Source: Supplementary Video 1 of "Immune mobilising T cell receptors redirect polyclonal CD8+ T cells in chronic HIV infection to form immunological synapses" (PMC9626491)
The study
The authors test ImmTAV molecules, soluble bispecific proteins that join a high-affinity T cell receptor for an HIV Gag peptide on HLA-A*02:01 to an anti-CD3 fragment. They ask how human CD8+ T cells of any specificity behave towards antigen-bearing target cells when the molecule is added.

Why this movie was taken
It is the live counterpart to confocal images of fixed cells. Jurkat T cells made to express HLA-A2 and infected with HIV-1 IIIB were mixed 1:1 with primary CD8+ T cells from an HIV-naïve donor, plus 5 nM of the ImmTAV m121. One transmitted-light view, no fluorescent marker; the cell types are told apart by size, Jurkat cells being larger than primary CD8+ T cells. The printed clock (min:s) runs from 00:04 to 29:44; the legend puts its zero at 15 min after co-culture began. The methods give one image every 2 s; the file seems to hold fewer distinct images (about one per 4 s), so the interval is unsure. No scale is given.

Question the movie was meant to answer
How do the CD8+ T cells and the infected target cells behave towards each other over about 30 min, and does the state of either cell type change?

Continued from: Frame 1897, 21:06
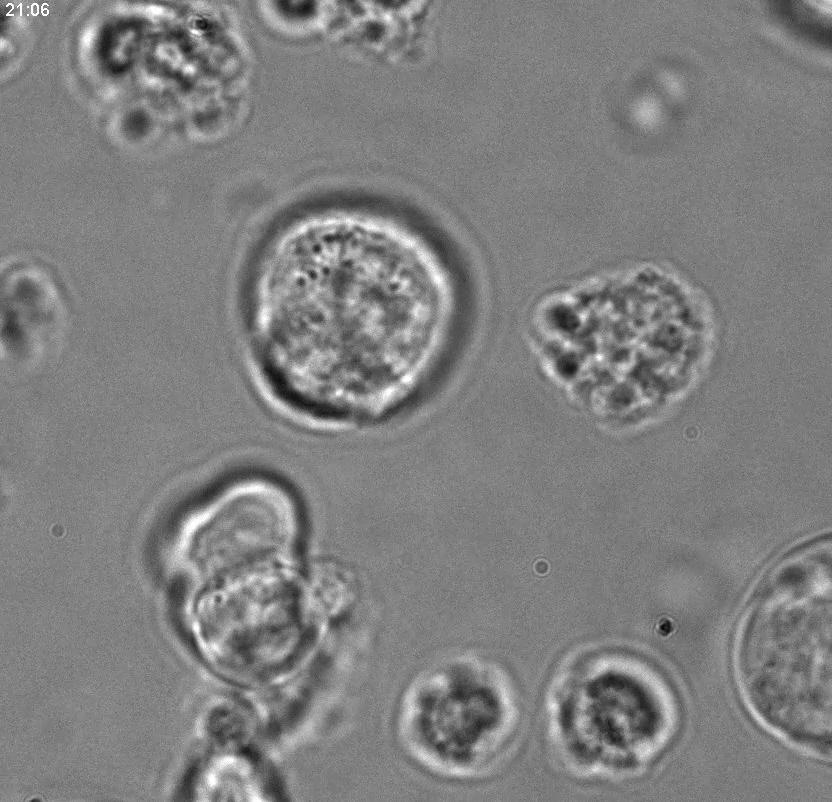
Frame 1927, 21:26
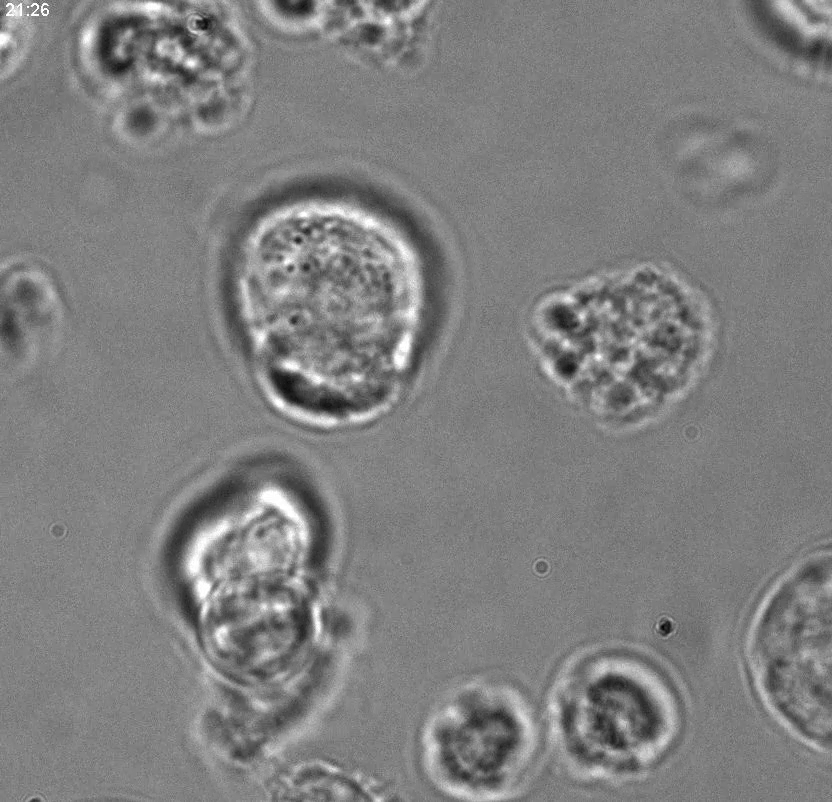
The upper T cell is spreading back into a distinct cap on its target, supporting the guess that the dark crescent was this cell. It stays a thin crescent until about 21:20, then thickens quickly. By 21:26 it covers one end of the target, with a notch and bright fold where the two cells meet. The target narrows from round to egg-shaped, so actin spreading and cortical tension are probably reshaping both cells. The vesicles remain at the far end, and there is still no blebbing.

The lower target keeps blebbing without rupturing. Its first bleb shrinks to a small remnant, while the second changes from a smooth, pale lobe to a granular, angular one by 21:20–21:26. Cytoplasm and organelles probably enter as a new cortex assembles and contracts, and a double edge at 21:20 hints that membrane is lifting again. The granular body keeps its outline. Below, the compact motile cell flattens by 21:10 and pulls away, so it is not holding this target.

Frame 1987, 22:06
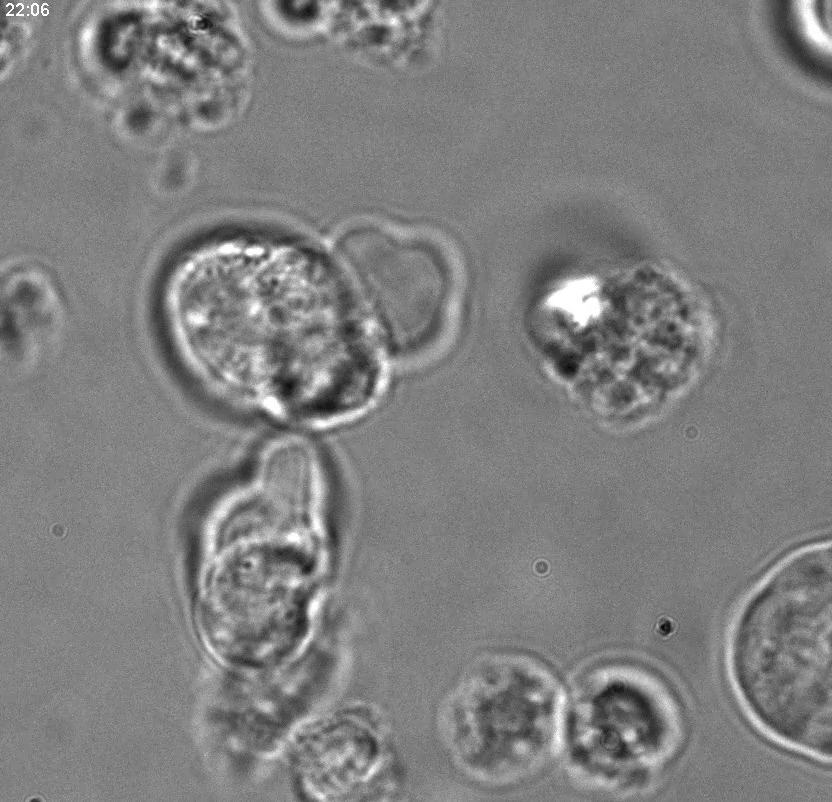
The upper target is now blebbing too, about 20 min after its T cell arrived and roughly two minutes after the lower target began. Its flank brightens at 21:34, membrane lifts beside the T cell contact by 21:40, and a rounded bleb forms by 21:46. The bleb then widens more slowly into a pale, lobed, organelle-poor sac, while a sharp boundary, probably the old cortex, holds the granules back. Contraction since about 18:00 probably built the pressure behind it. Its base reaches the T cell's margin, so a T cell origin is possible but less likely. The T cell stays attached and becomes thicker and more granular.

The lower target pushes out a smooth, blunt finger that reaches the upper pair by about 21:46, probably another bleb; arcs at its base suggest successive cortices. Similar blebbing in both engaged targets strengthens the case for T cell attack, though HIV injury remains possible without an m121-free control. Both bodies remain intact. The motile cell compacts again below without holding either target.

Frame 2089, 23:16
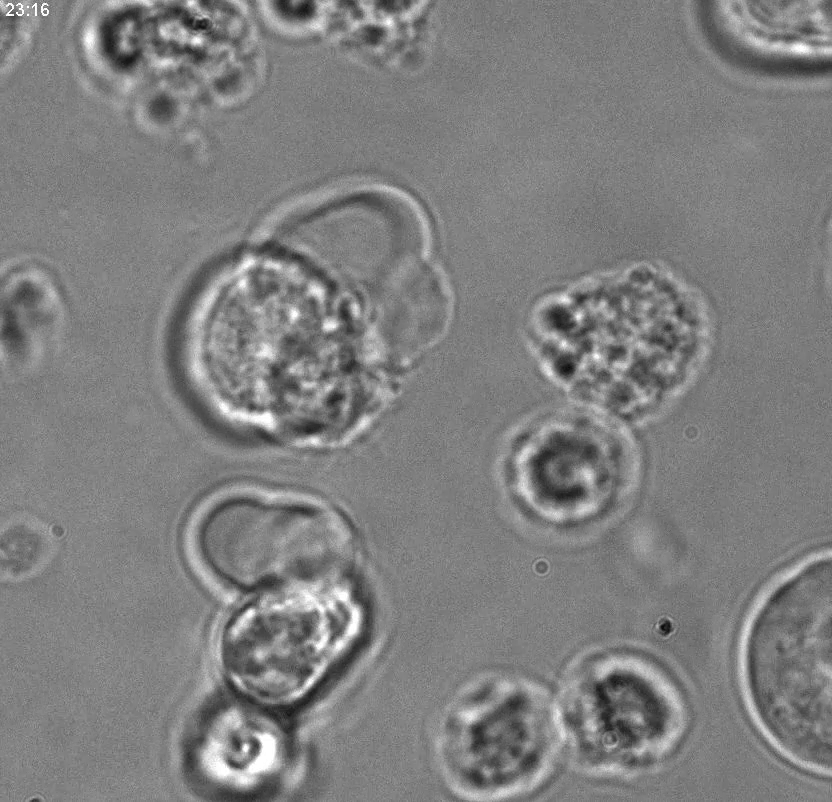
Both targets are now blebbing in repeated rounds, and the membrane domes are getting larger relative to the cell bodies. On the upper target, arcs appear inside the first bleb by 22:20. From about 22:34 a fresh sheet lifts beyond them, the bleb enlarges by 22:54, and a second dome bulges out beside it by 23:04. Renewed actomyosin pressure probably tears membrane off a partly rebuilt cortex, leaving the arcs as old cortex. Its T cell rounds into a distinct body from 22:20 to 23:04, then loses that outline by 23:16, probably respreading over the target.

The lower target's finger draws back from the upper pair by 22:20, then widens from 22:40 into a broad, pale dome joined at a neck to a compact granular body. Displaced cytosol explains this, but water entry could add to it; neither target has visibly ruptured. The motile cell alternates between flat and compact, ending round against the lower target, which is not yet a stable conjugate. A small round cell settles beside the granular cell, a passive arrival rather than crawling.

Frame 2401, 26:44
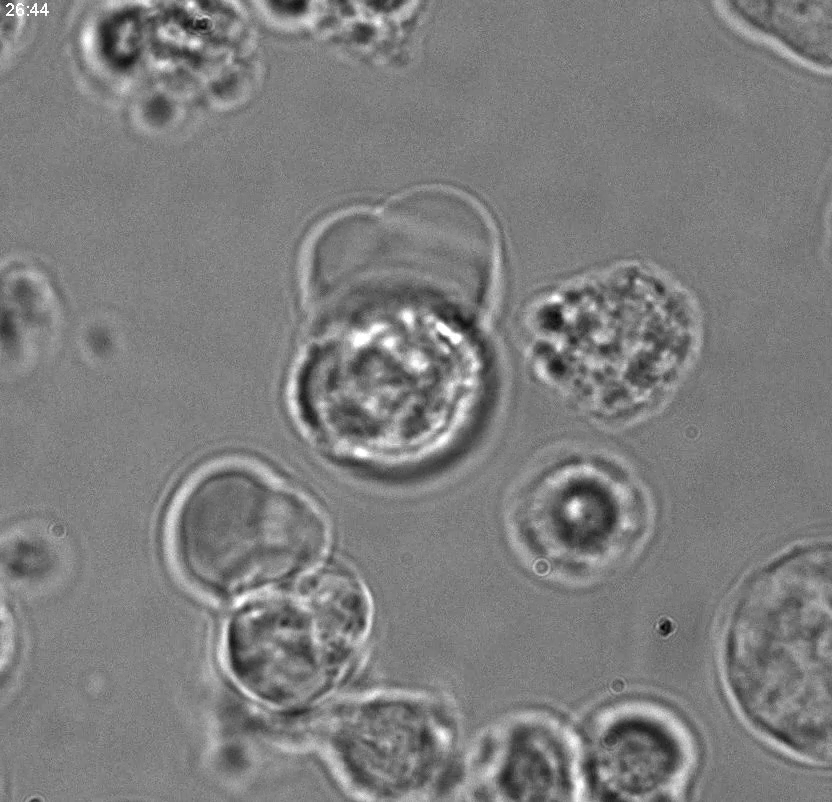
The upper T cell is still attached to a target that has been blebbing for several minutes, with no sign that injury makes it let go. It re-emerges as a rounded body by 25:00, is marked off by a notch at 25:34, then merges into a compact shared outline by 26:10, probably by respreading or rotating over the target. The vesicle cluster lies opposite it at 25:00–25:34, again favouring a target origin.

That target makes several domes at once, and they do not share one fate: a lobe that bulges beside the vesicle cluster at about 24:07 is gone by 24:47, while others grow into one broad dome by 25:34 and a larger two-lobed one by 26:44. The lower target keeps its dome, which changes shape, brushes the upper pair and rounds up again. Some blebs are still pulled back, or turn out of view, and others persist, so cortical repair is probably uneven, with water entry possibly adding to the persistent domes. Both granular bodies remain bounded; lysis is not evident.

The motile cell spreads from 24:24, comes back beside the lower target and rounds against its flank around 26:20–26:30, then stretches out again. Its tail runs to a blurred body beneath the target, possibly the original lower T cell out of focus, so it is tethered nearby rather than leaving, yet never forms a steady contact.

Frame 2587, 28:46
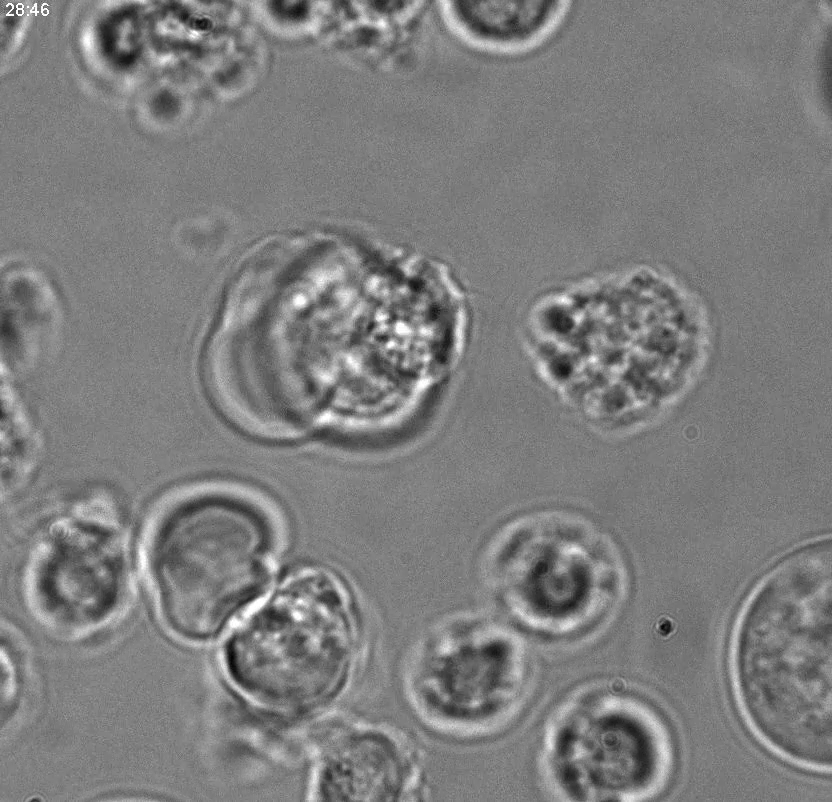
The upper T cell is still gripping and reshaping its target, whose blebbing looks like ongoing turnover rather than simple swelling. By 27:24 the T cell bulges out beside the target and the two-lobed dome breaks into several smaller ones. A single broad dome dominates by 27:46, while the T cell is a rounded body set off by a notch. It then loses that outline by 28:26, probably respreading or turning out of view as the pair pulls off the granular cell and rotates. Folded edges within the dome at 28:46 fit repeated membrane lifting over older cortex, so cortical repair probably continues.

The lower target keeps one smooth dome, now indented against its granular body, consistent with stalled retraction. Neither target visibly ruptures. Below it, the motile cell compacts back against the target by 27:04, ruffles, then stretches away by 28:26, again without stable arrest. A rounded small cell arriving beside the dome has probably drifted in.

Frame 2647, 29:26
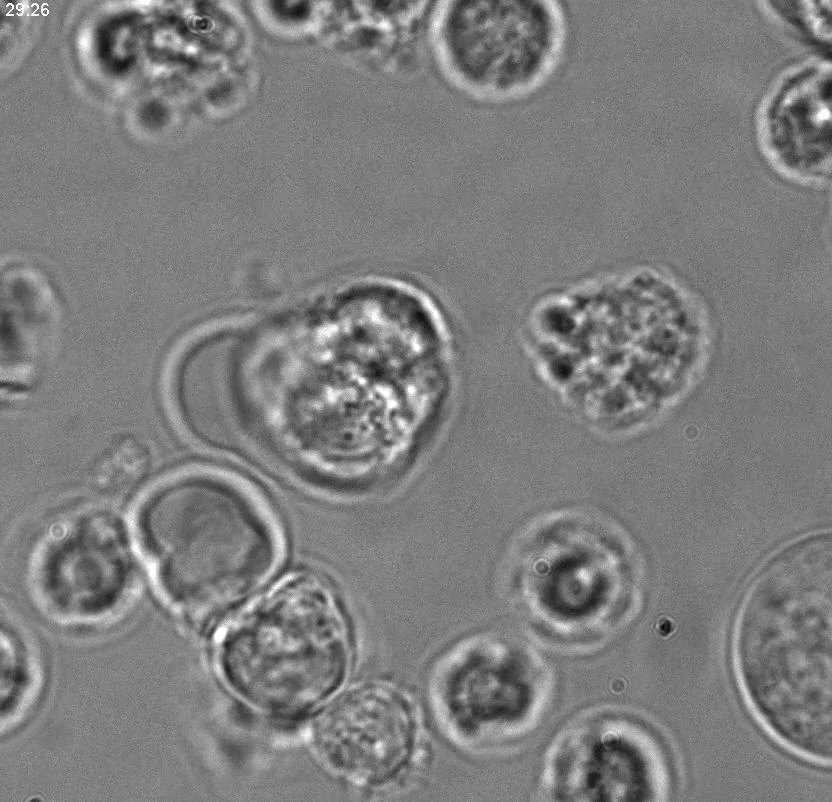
The upper target is still making new blebs while older ones retract or merge, so its cortex remains contractile late in the movie. Its folded dome shrinks by 28:54, and a second bulge pushes out from the flank at 29:00. By 29:06 the two share a broad outline with arcs inside, probably old cortex, and from 29:14 one smooth, nearly organelle-free dome remains, held apart from the granules by a sharp boundary. Such turnover within seconds favours pressure-driven blebbing with cortical repair over steady osmotic swelling. A dark crescent opposite the dome from 29:06 is probably the T cell flattened over the target, though the pair's rotation makes this uncertain.

The lower target keeps its large dome. The indentation beside the granular body opens out by 29:06, but a new notch forms in the dome's side by about 29:22, so this bleb is still changing shape without clearly retracting. Both targets appear injured but unruptured. The motile cell rounds up against the lower granular body again by 29:26, too briefly to call it arrested.

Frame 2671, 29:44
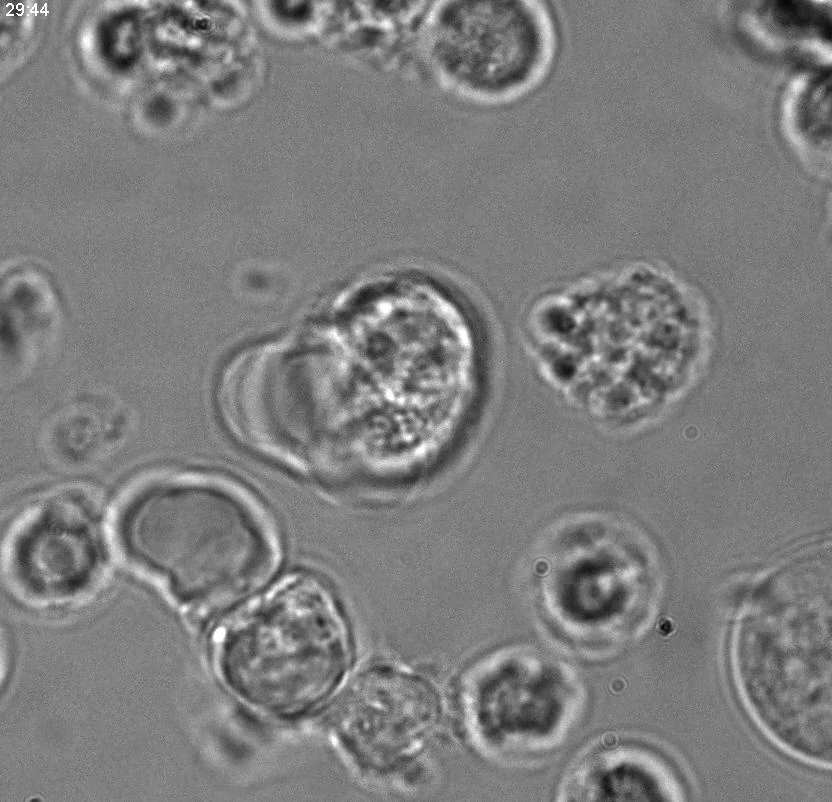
Both targets end the movie still remodelling their blebs, with bounded granular bodies, so they look injured but not lysed. The upper target's dome holds until about 29:40, while a shallow bulge rises on its lower flank by 29:36 and smooths out. By 29:44 the dome is smaller and crossed by several arcs, as expected if a rebuilt actomyosin cortex is pulling membrane back, though the pair's shift could exaggerate this. The T cell is probably still overlapping the target, but its outline cannot be separated reliably.

The lower target's dome bulges sideways from 29:34 and its notch deepens, so this bleb is not inert. It probably pushes the small cell beside it, which moves away. The motile cell flattens and turns angular by 29:34, again failing to arrest.

Overall, durable T cell attachment preceded target contraction and then blebbing, consistent with m121-redirected attack; without a control, causation remains an inference.

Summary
The TCR end of m121 binds Gag peptide on HLA-A2, and its anti-CD3 end engages CD3, so CD8+ T cells of any specificity can be directed onto infected cells. Here, one probable CD8+ T cell is already on a large, round, probable Jurkat at 00:04. Another crawls to a second target, touches it at about 01:56, rounds up by 02:34, stretches over it once more and settles by about 03:10. The upper T cell then cycles between rounded body and flat cap, probably by actin remodelling (14:10). Its target contracts briefly and recovers (15:30–16:20), then contracts again, lastingly, from about 18:00. The lower target changes shape at 18:54 and blebs from 19:24 (dome at 20:04). The upper target blebs from about 21:40. Both make large, organelle-poor domes (23:16), and these are still remodelling at 29:44. Neither target visibly ruptures. The upper T cell probably stays attached throughout, while the lower one cannot be tracked reliably after about 19:00, although a blurred body remains beneath its target. Another motile small cell touches the lower target repeatedly, apparently tethered by its tail, without arresting.

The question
The movie answers this partly. CD8+ T cells crawl, attach to and hold targets for many minutes (02:34–18:04, including 14:10), and the upper one loses its migratory shape on contact. Both engaged targets go from unblebbed to contracted and blebbing (20:04, 23:16, 29:44), whereas a large neighbour, partly in view and with no clear, lasting T cell contact, keeps an unblebbed outline. This fits redirected killing, with blebbing as probable apoptotic injury. Earlier paleness of the upper target is better explained by flattening than by membrane damage. Death is not shown, because no dye reports membrane permeability or caspase activity. Only two pairs are followed, cell identity rests on size, the neighbour's infection status is unknown, and without an m121-free control HIV injury or ordinary adhesion could contribute.

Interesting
1. The upper target blebs about 19 min after its T cell rounds up on it, and the lower one at least 19 min after attachment. This delay may reflect the time needed for granule delivery and caspase activation. The timing is clear, but two pairs cannot establish a rule. Granule, calcium and caspase reporters, with and without m121, would test it.

2. Blebs carry internal arcs, and some retract within about a minute while others persist. Targets may keep rebuilding their actomyosin cortex while injured. I am moderately sure, since rotation and focus can mimic some changes. F-actin and membrane labels, ROCK inhibition and a viability dye would separate this from osmotic swelling.

3. The upper T cell probably stays on its target for about eight minutes after blebbing starts. In other work, cytotoxic T cells usually release dying targets, and caspase activity in the target helps trigger this. High-affinity bridging might delay release, or the target may not yet be dying. I am unsure of this; labelled T cells, m121 titration and peptide-specific T cells without m121 would test it.

